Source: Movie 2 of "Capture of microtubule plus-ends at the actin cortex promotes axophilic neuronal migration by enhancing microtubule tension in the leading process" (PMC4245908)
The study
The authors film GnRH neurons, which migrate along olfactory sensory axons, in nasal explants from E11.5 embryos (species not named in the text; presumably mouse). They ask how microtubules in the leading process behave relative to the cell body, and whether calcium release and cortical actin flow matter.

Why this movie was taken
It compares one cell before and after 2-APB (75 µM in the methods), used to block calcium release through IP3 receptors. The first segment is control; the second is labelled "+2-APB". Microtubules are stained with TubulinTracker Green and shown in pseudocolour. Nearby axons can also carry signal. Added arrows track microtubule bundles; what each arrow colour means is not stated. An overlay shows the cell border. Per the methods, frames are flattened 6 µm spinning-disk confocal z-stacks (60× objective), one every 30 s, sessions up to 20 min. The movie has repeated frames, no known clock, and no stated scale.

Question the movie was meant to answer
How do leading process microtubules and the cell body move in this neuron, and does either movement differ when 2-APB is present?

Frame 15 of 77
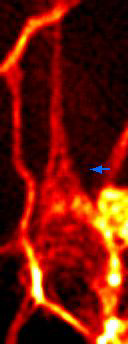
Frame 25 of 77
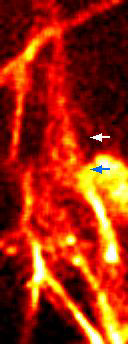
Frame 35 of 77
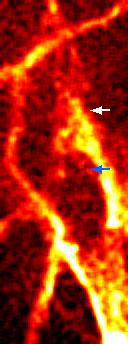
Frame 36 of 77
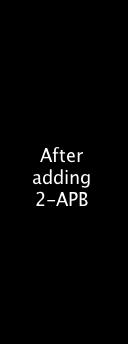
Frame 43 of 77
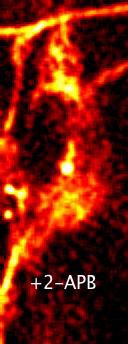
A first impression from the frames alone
Microtubule-to-nucleus spacing holds in control but shrinks under 2-APB. Seen: in control the marked bundles and nuclear front each advance about 0.55-0.6 of a nuclear length and end at nearly their starting separation. Under 2-APB the bundles move back about a sixth of a nuclear length, while the front of the nucleus moves much less, so the separation falls by roughly a quarter to a third. Inference: loss of IP3-receptor calcium release may remove a forward pull on the microtubules, so they relax onto a nucleus that something else holds in place. A nucleus simply hung on the bundles should retreat with them. The unequal movement suggests separate anchoring of the soma, or compressible bundles. One cell and hand-placed arrows limit this.

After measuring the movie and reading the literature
Stalled neuron's microtubules slip back toward its nucleus
In one migrating neuron, microtubules and nucleus advanced together before a calcium-release blocker, but afterwards the microtubules slid back towards a nearly still nucleus, as the source paper reports, and the gap between them narrowed in both segments.

A migrating GnRH neuron must move its nucleus into the leading process. The first reader saw bundles and nucleus advance with constant spacing in control, then bundles fall back toward a nearly still nucleus under 2-APB. The movie holds one cell, so every count is one of one, and vehicle, washout and replicate tests cannot be run.

The result against the claim comes first. Control spacing does not really hold. It starts and ends at 43 px, but in between it rises to 52 and falls to 36. Averaging the first and last five frames gives 48 to 40 px in control and 41 to 30 px under 2-APB, with similar slopes of -0.53 and -0.68 px per frame. The contrast depends partly on which end frames are chosen.

What is seen is the change in direction. In control the marked bundles advance 59 px and the nuclear front about 60 px, each about 0.6 of the 99 px nucleus. Under 2-APB the arrow retreats 15 px and the front only 2-4 px. Because arrows were hand-placed, I tracked patches without them: bundles still retreat more than the rim, about 9 against 4-5 px, a smaller difference than the arrows suggest. The crossing axon is steady. Control-front patches tracked badly, so there I rely on edges.

The source paper contains this. Figure 3C,D, from this cell, gives 3.4 to 3.6 um in control and 3.6 to 2.3 um in 2-APB; the text reports reversal towards the stalled soma and uncoupling. Its group data agree with my slopes: in 35 frames from five explants, convergence rate did not differ with 2-APB (p=0.23). One migrating control converged, and one spontaneously paused neuron closed from 6.1 to 2.7 um, which weighs against a drug-specific collapse.

Cause is not tested by this movie. Loss of forward pull is supported by the paper: ConA cut frames with forward movement from 45% to 13%, and 2-APB lowered EB1 at the cortex. Passive relaxation and a separate soma anchor are untested. The authors infer an active drawing-together, from soma elongation and slower migration in nocodazole.

The nearest paper is the source itself; related actin-microtubule coupling in granule neurons is more distant. Nothing in the observation is left as new, and I score it low.

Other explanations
1) Any stall gives this; the cell may have paused by itself. For: one paused neuron converges 6.1 to 2.7 um. Against as sole account: group 2-APB and EB1 data. Not excluded for this cell. About 15%.
2) Passive relaxation onto a separately anchored soma (first reader). For: front nearly still. Against: control also converges while moving (Fig 1C), so no drug-specific collapse needs explaining; the authors read convergence as active from soma elongation and nocodazole. No mechanical test was possible. About 15% as a contributor; may overlap with the main account.
3) Tracking, focus or stain artefact. For: hand-placed arrows, smaller patch difference, fading distal stain. Against: kymograph, patches and centroid all go backward, axon steady. About 10%.
4) Crowding near the crossing axon, about 30 px ahead at drug start: could stop advance, does not explain reversal. About 10%.

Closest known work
PMC4245908 (opened, the source) is nearest: same cell, same distances, same reversal, uncoupling and loss-of-pull account; it differs in reading convergence as active and independent of the drug. What is left as new: nothing in the observation; only the untested soma-anchor idea.
PMC5331215 (passages opened): granule neurons, drebrin couples microtubules and actomyosin; no bundle-to-nucleus spacing after calcium block in the passages read.
PMC4289176 (passages opened): actomyosin positions the Golgi ahead of the nucleus; no such spacing measure in the passages read.
Hutchins et al. 2013 was seen only as a citation; not found in searches, not opened.

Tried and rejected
'Control spacing is constant': rejected, first-five to last-five falls 17%. Drug-specific convergence: not supported. Drift as the cause: rejected, axon steady in the drug segment, common motion cancels in spacing. Pure arrow artefact: rejected, but arrows exceed the patch shift. Control-front patch tracks: discarded as unreliable. Rear bright mass moves back about 17 px by one track; may be a neighbouring cell, not pursued. Not possible here: vehicle, washout, replicate cells, force or calcium readout.

